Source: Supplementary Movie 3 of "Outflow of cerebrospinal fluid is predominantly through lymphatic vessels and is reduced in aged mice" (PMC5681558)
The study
The authors infuse fluorescent tracers into the CSF of anaesthetised mice and use near-infrared stereomicroscopy to examine by which routes, and how fast, CSF leaves the skull, comparing possible venous and lymphatic pathways.

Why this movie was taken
In rodents the posterior facial vein receives blood from the brain and dural sinuses, so it was imaged to test for direct outflow to blood. A C57BL/6J-Tyrc-J albino mouse received 2.5 µL of 200 µM P40D680, a 40 kDa pegylated near-infrared dye, in the right lateral ventricle. The skin on the side of the head was then cut to expose the junction of the internal maxillary and posterior facial veins. Single greyscale panel after a title card, near-infrared (Cy5 filter) channel; brighter means more near-infrared signal, from tracer or background. The vein is not labelled in the frames seen. Imaging starts 10 min after infusion, one image per 15 s for about 20 min, ×22 zoom; the printed clock appears to count from the start of imaging. Scale bar 500 µm.

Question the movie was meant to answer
Does tracer signal appear in the posterior facial vein during the imaging period, and how does signal in the field change over time?

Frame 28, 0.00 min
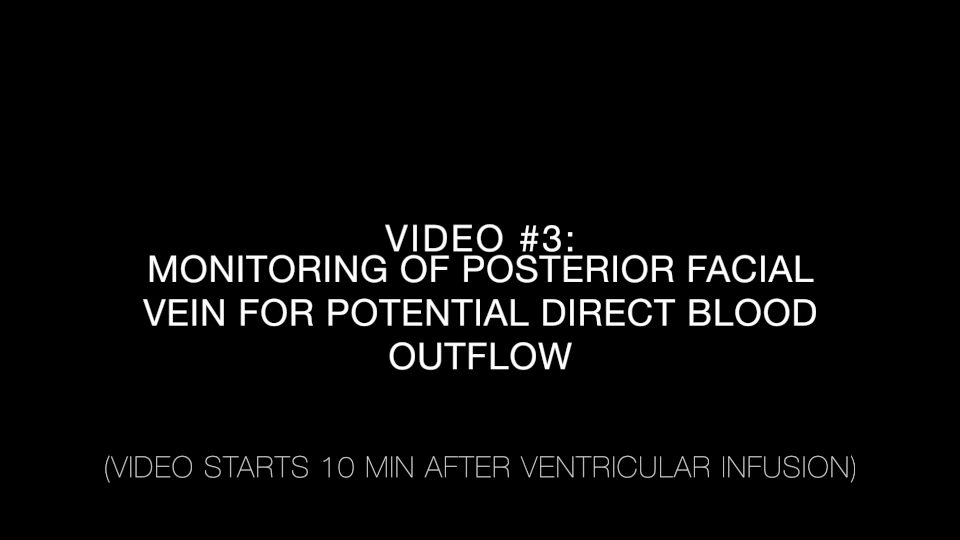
Cerebrospinal fluid, secreted mainly by the choroid plexuses, moves from the ventricles into the subarachnoid space and must leave the skull about as fast as it is made. Two exits are in contention. In the classical view, CSF crosses arachnoid projections straight into the dural venous sinuses; in the alternative, it follows cranial and spinal nerves, and perhaps dural vessels, into lymphatics, then passes through lymph nodes before reaching the blood.

The posterior facial vein can help separate these, because in rodents it carries blood from the brain and sinuses. P40D680, a 40 kDa pegylated dye, should be too large to cross intact capillary walls readily, so it should largely travel with the fluid that carries it. Direct sinus outflow would be expected to bring tracer into this vein early, although flowing blood would dilute it; lymphatic outflow should bring it later, by way of the general circulation. Tracer in nearby lymphatics or tissue would have to be told apart from tracer inside the vein.

This frame is only a title card, so it shows no tissue and gives no baseline for the vein. It states that filming starts 10 min after ventricular infusion, so the tracer has probably already begun spreading through the CSF, and any earlier venous passage would go unrecorded.

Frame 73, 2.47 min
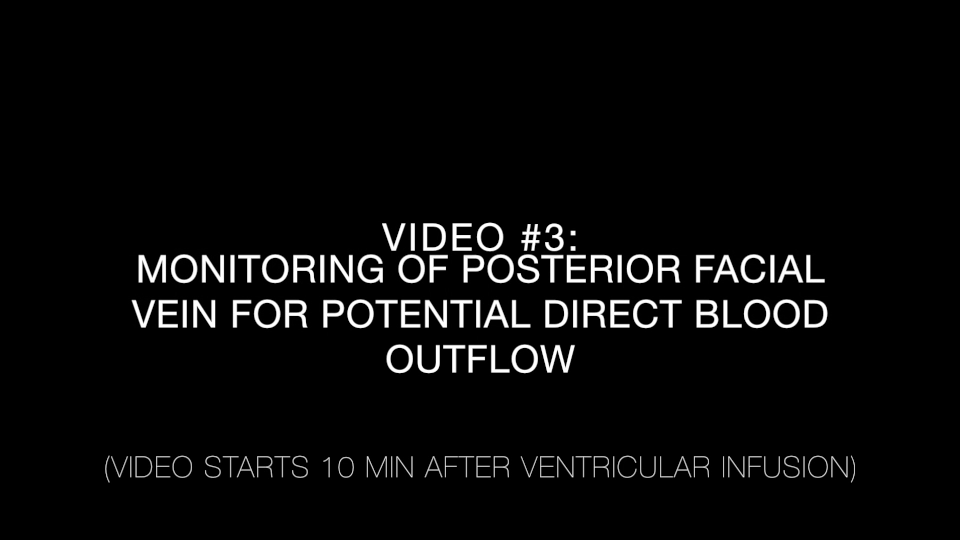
The vein and its surrounding tissue have not been shown yet, so this interval says nothing about CSF outflow. The title card is still up, and only its lettering changes. No imaging clock is visible, so the 2.47 min in the label should not be counted as physiological time or as a tracer-free period in the vein.

The unseen 10 min after infusion still matter. Other work puts mouse CSF volume at roughly 35–40 µL, and production estimates vary with the method, from very roughly 0.1 µL/min through about 0.35 µL/min (PMC8004496) to 0.6–0.85 µL/min (PMC11809428). The 2.5 µL infusion is therefore a modest addition, and CSF turnover in 10 min would be between about 1 and 9 µL. Tracer has probably begun to move out of the ventricles, with most of it still inside the skull. The first tissue image will be an already post-infusion starting point, where tracer and background cannot be separated by brightness alone; later change within the vein will be more informative.

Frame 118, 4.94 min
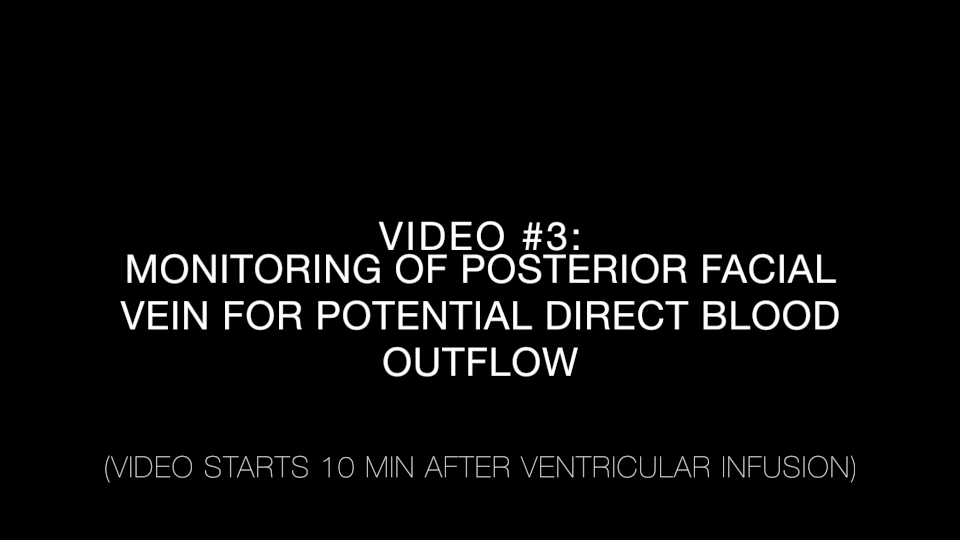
The vein and its surroundings are still unseen: the title card stays up and only its lettering enlarges, so this interval gives no evidence for or against direct outflow to blood, and the label's minutes still do not measure time in the mouse.

One point will matter when tissue appears. Mouse brain blood flow, from other work, is probably a few hundred microlitres per minute, several hundred times or more the rate of CSF production. Even if all CSF entered the dural sinuses directly, venous blood would therefore dilute the tracer heavily on its first pass. Tracer retained in plasma would also recirculate and build up, so direct outflow might look like a gradual rise within the vein rather than a bright plume. A dark vein would then argue against substantial early outflow only as far as the camera could detect such diluted dye.

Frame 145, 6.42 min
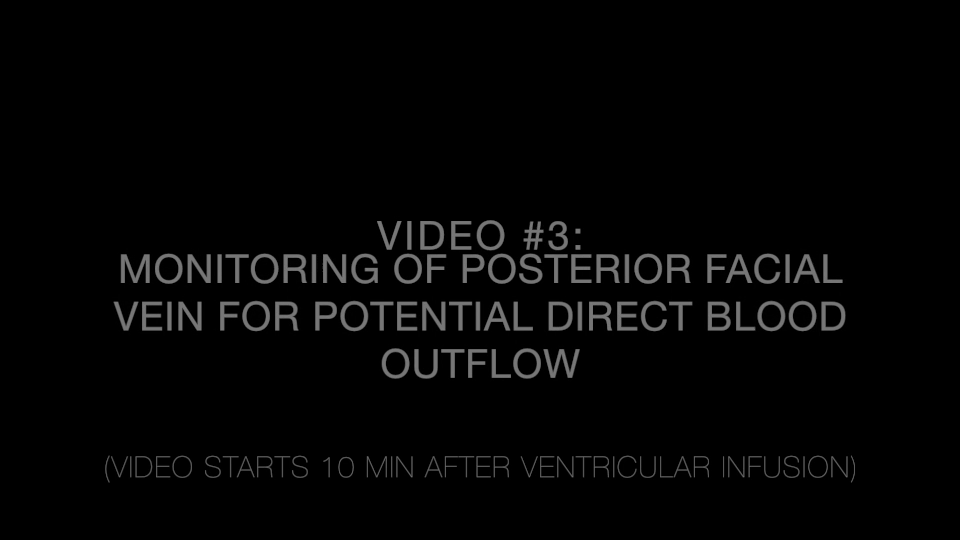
The mouse's vein and neighbouring tissue remain unseen, so this interval adds no evidence on how CSF leaves the skull. The title card is only fading out, and this dimming is an editing transition, not tracer clearance.

When tissue appears, anatomy will matter as much as brightness. In other work, tracer leaving along cranial nerves reaches lymphatics outside the skull that drain to mandibular and deep cervical nodes, and collecting lymphatics commonly run beside veins. Signal along the outside of the posterior facial vein could therefore be lymph, or fluid spreading through loose connective tissue, whereas tracer carried by blood should fill the lumen and appear in the neighbouring vessels too once it has recirculated. The vein receives blood from the face as well as from the brain and sinuses, so tracer from direct sinus outflow would probably be diluted further there.

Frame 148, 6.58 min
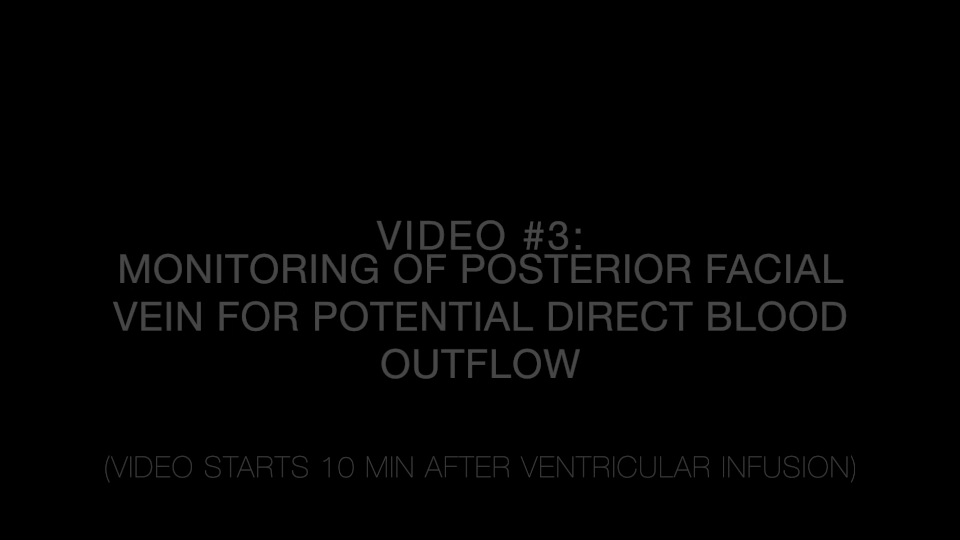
The vein and the tissue around it are still out of view, so this interval says nothing new about where CSF is going; only the title card has faded further, and no tracer has been seen to enter or leave anything.

The mouse's condition will also affect how the timing can be read. In other work, the choice of anaesthetic changes CSF production and the speed at which tracer reaches lymphatics, probably in part through changes in breathing, arterial pulsation and brain extracellular space. Cutting the skin could also disturb superficial lymphatics or let interstitial fluid leak. The onset of any signal will therefore describe outflow in this anaesthetised, surgically exposed animal, and may not match the rate in an awake mouse.

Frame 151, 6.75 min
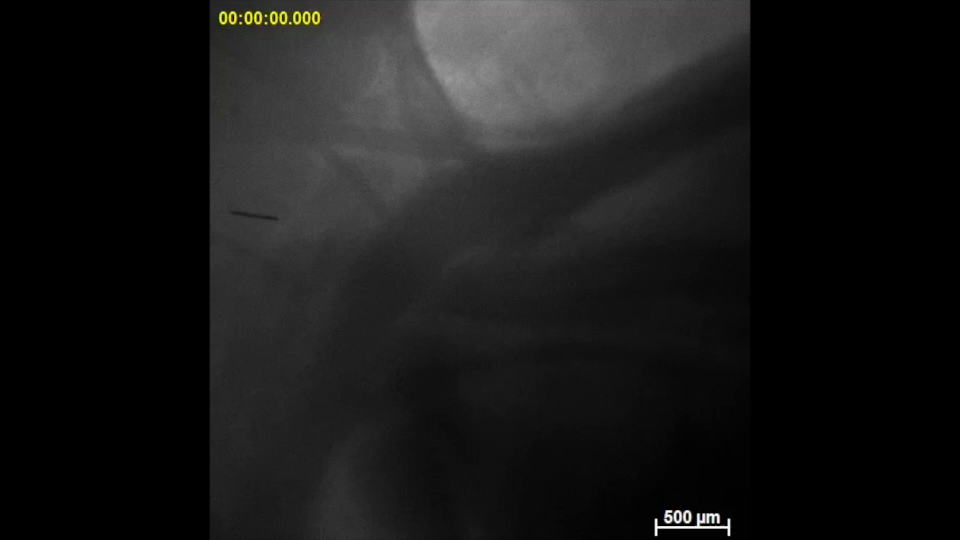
Ten minutes after infusion, the blood leaving this side of the head shows no obvious concentrated tracer. The clock reads zero as the tissue first appears, and a broad, curved band roughly half a millimetre wide, with darker branches or folds beside it, runs through brighter surroundings. Its width and course suit the posterior facial vein and its junction with the internal maxillary vein, though that identification is probable rather than certain. The band is not empty of signal: its middle gives roughly a quarter to a third of the light of the bright rounded tissue beside it. Venous blood would look dark here if it carries little dye, and deoxyhaemoglobin also absorbs some light in this range, so darkness does not prove the tracer is absent.

The authors' movie description attributes the background to P40D680 still inside the skull, so the blood-filled vein probably shows partly as a shadow against light from dye in the CSF behind it. Autofluorescence may add to this, and a single image cannot divide the two. The rounded, brighter tissue could be gland, muscle or simply a more transparent window. This is the starting level, not a pre-infusion baseline; a rise inside the band relative to its neighbours would be the sign of dye reaching blood.

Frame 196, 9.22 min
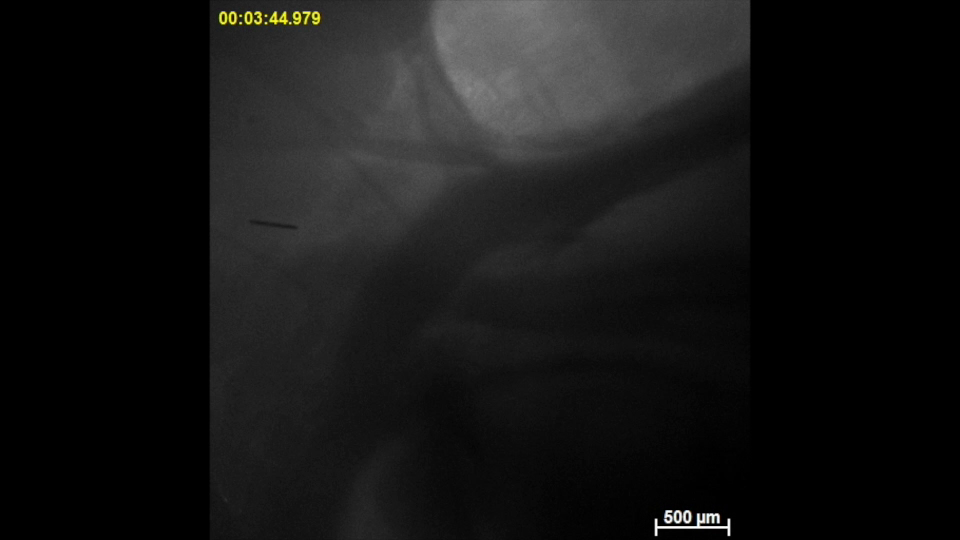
Nearly 14 min after infusion, the blood in the probable posterior facial vein still carries no detectable build-up of tracer: the lumen loses about a fifth to a quarter of its signal over these 3 min 45 s along the whole visible length. No bright stream enters at the junction, and no bright line develops along the vessel wall to suggest a filling lymphatic. Any dye reaching this blood is therefore below what the camera can separate from background, which is not the same as none.

The rounded tissue beside the vein dims too, by about 12%, the opposite of tracer accumulating there. The authors' movie description attributes this falling background to P40D680 inside the skull. Dye leaving the ventricles and spreading through the CSF would dim the light behind the tissue, and in other mice imaged through the skull the ventricular signal fell while a cistern brightened (PMC6338719). Bleaching may add to the fall. The lumen probably dims because less of this scattered light reaches it. Vessel and tissue shift together by about 140 µm, probably from the animal settling, so this is not flow.

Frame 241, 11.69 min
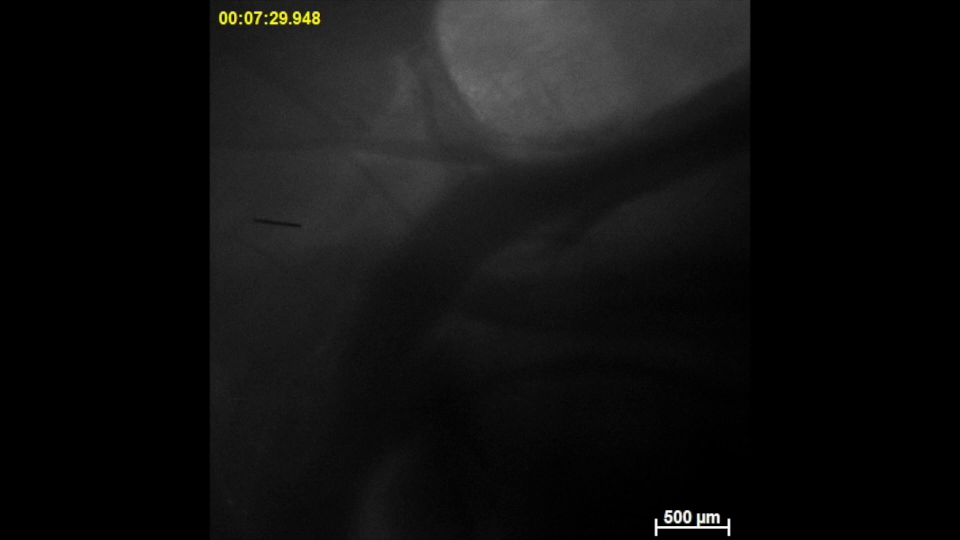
About 17.5 min after infusion, blood in the probable posterior facial vein still shows no tracer build-up. Over this interval the lumen darkens by nearly a third, more in proportion than the rounded tissue's 17%, and the smaller dark branches beside it do not brighten either. Recirculated dye should raise all of these vessels together, since mouse blood completes a circuit in seconds.

The dose sets the scale. The infusion holds about 0.5 nmol of dye, so even 5% of it in roughly 1 mL of plasma would be only about 25 nM. A dark vein therefore argues against large early transfer to blood, but the movie does not show whether the camera could detect so little.

The bordering tissue keeps fading without a moving front. That suits light scattered from a deep source that is itself weakening, as expected if dye in the CSF inside the skull is spreading or leaving; bleaching could contribute and would look similar. The falling background could hide a very small rise in the blood.

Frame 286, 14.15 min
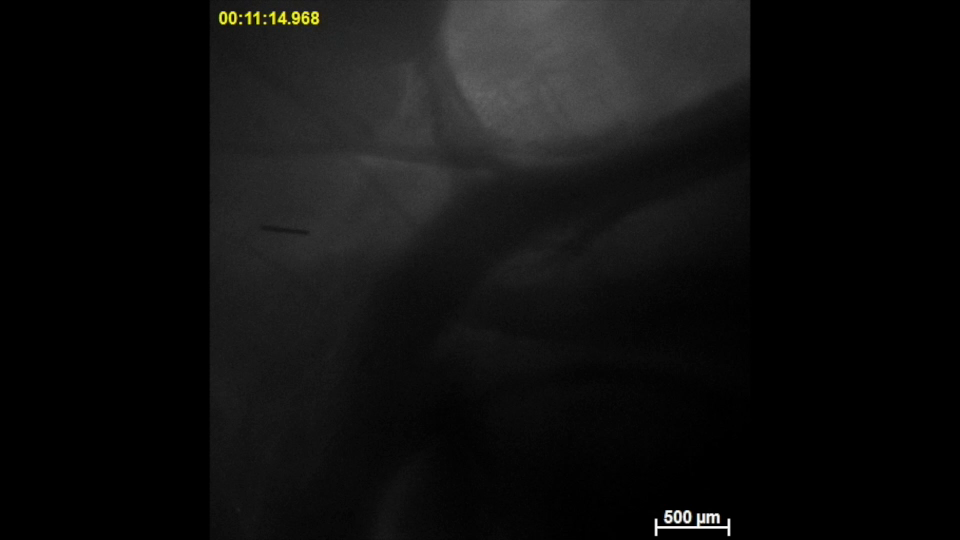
About 21 min after infusion, blood in the probable posterior facial vein still shows no tracer build-up. Over these 3 min 45 s the lumen and the smaller dark branches beside it stay dark, with no gain on the surrounding tissue, which fades only slightly. Dye retained in blood should accumulate, and PEG of about 40 kDa is generally cleared slowly by the kidney, so rapid renal loss is unlikely to be hiding a substantial earlier input.

Delay upstream remains possible. Tracer placed in a lateral ventricle must first reach the subarachnoid exits, so the first CSF to leave may carry little dye by either route. The continued darkness fits lymphatic outflow that has not yet reached the blood, but does not show it, because no filling lymphatic appears here. A thin tissue edge next to the vein looks crisper as the field shifts slightly; settling or focus explains this better than tracer arrival.

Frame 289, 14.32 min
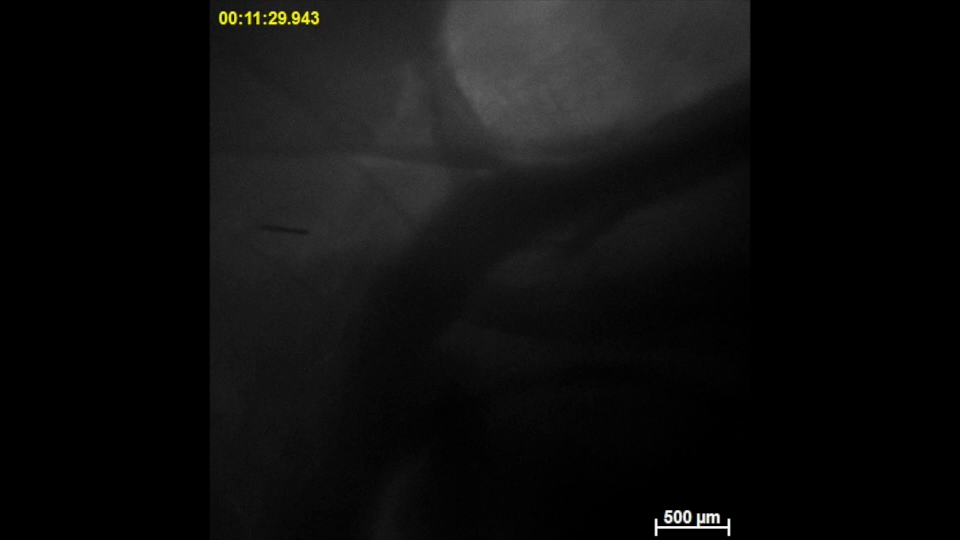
Blood in the probable posterior facial vein gains no detectable tracer over this single 15 s step, about 21.5 min after infusion: the lumen and the darker branches beside it become darker, if anything. At the production rates reported elsewhere, only about 0.03–0.2 µL of CSF would leave the skull in 15 s by all routes, so even direct outflow should add almost nothing visible in so short a time. The step rules out only a sudden concentrated pulse at the moments sampled, since blood could carry a brief one past between images.

The whole field dims together by about 9%, with vein, rounded tissue and distant tissue all losing signal at once, so the fine tissue edge looks softer mainly because there is less light. Drainage should not remove signal from every tissue in 15 s, and bleaching should not act in one step. A brief change in illumination, or in how light reaches the surface, fits better than any movement of tracer.

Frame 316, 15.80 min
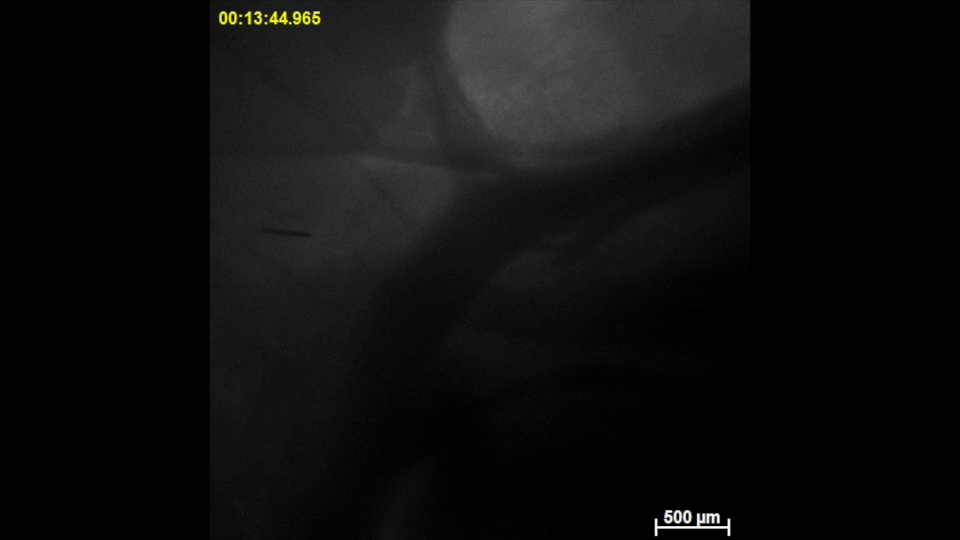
Nearly 24 min after infusion, blood in the probable posterior facial vein still shows no detectable tracer build-up. Over these 2 min 15 s the lumen and the darker branches beside it stay dark, and no bright thread fills along the vessel. The rounded tissue loses about 6% more of its signal, without a moving front, which fits a continued weakening of the light from tracer inside the skull, perhaps with some bleaching.

Elapsed time makes the negative somewhat more informative. At production rates from other work, roughly 2–20 µL of CSF has been made since infusion, so if the tracer were well mixed and all outflow went straight to blood, perhaps 6–40% of the dose could now be in plasma, or about 30–200 nM. Incomplete mixing or anaesthetic-slowed flow would lower that. Dye held in lymphatics and nodes elsewhere would also leave this vein dark, but the movie does not show that route or the camera's detection limit.

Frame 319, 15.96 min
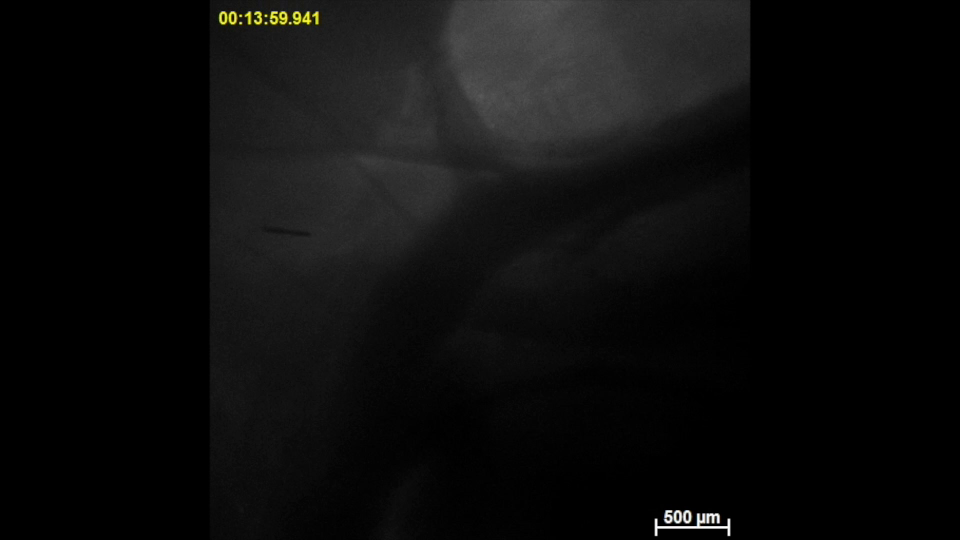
Blood in the probable posterior facial vein still gains no detectable tracer over this single 15 s step, now about 24 min after infusion: the lumen darkens, and no bright stream enters at the junction. With so little CSF leaving the skull in 15 s, this adds almost nothing to the negative result beyond ruling out a sudden bright pulse at the sampled moment.

Signal falls across almost the whole field at once, by about 8% on average. Light is lost from the rounded tissue, the tissue on both sides of the vein's curve and the lumen alike, with the darkest parts losing the largest share. Tracer clearance should not act on all of these in 15 s, and gradual bleaching should not make a step. A brief change in illumination or in the tissue's position, perhaps from breathing, fits better. Steps like this ride on the slow fading and should not be read as part of it.

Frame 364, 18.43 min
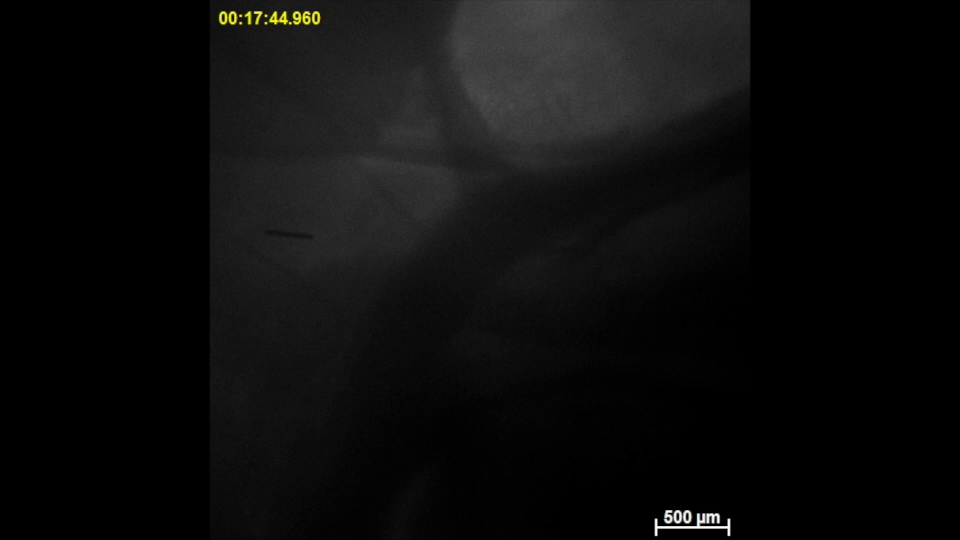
Nearly 28 min after infusion, blood in the probable posterior facial vein shows no convincing tracer build-up. Over these 3 min 45 s the limb beside the rounded tissue does not brighten, the smaller dark branches do not brighten, and no filling lymphatic appears alongside. Another 0.4–3 µL of CSF would have been made at the rates reported elsewhere, so any direct transfer to blood has had more time to accumulate.

The other limb, beyond the vein's curve, becomes slightly less dark, by roughly a tenth to a third of its very low signal, part of it a field-wide recovery within 15 s. Dye carried in the blood should lighten both limbs and the side branches together. Fine edges beside the vein soften over the same minutes, so neighbouring light blurring or scattering into this limb is the likelier cause, though a very small dye contribution cannot be excluded. The rounded tissue fades by about 8%, in keeping with weakening signal from inside the skull, so contrast shrinks from the tissue side there and from the lumen side beyond the curve.

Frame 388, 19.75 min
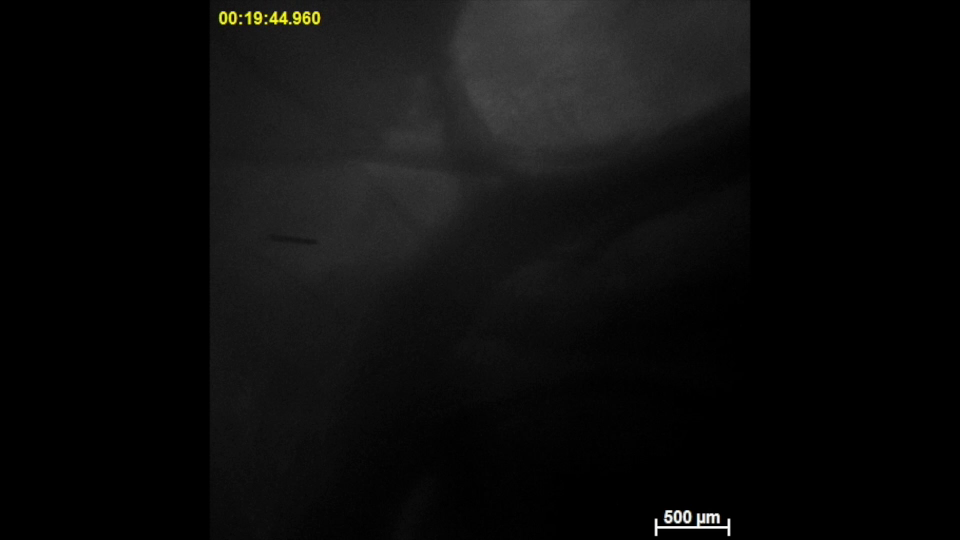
Nearly 30 min after infusion, blood in the probable posterior facial vein still shows no convincing tracer build-up. Over these last 2 min the limb beside the rounded tissue stays at its level, no bright stream enters at the junction, and no lymphatic fills beside the vessel. The limb beyond the curve lightens slightly again while the side branches do not, so blur or scattered light still explains it better than dye in blood. The rounded tissue loses a few percent more, but most of the field has stopped fading, as the tissue shifts by a few tens of micrometres.

The movie's answer is therefore negative: between about 10 and 30 min, blood in this vein gained no clear tracer signal. That argues against large, rapid outflow of this 40 kDa dye into the blood and is compatible with a slower lymphatic route, which these frames do not show. The group's companion movies, with the same ventricular dose, do show it: dye becomes visible in neck lymphatics and mandibular nodes about 12 min after infusion, and in leg vessels only by about 30 min. Blood-borne dye is thus detectable with this method, though the limit for this deeper vein is unknown.

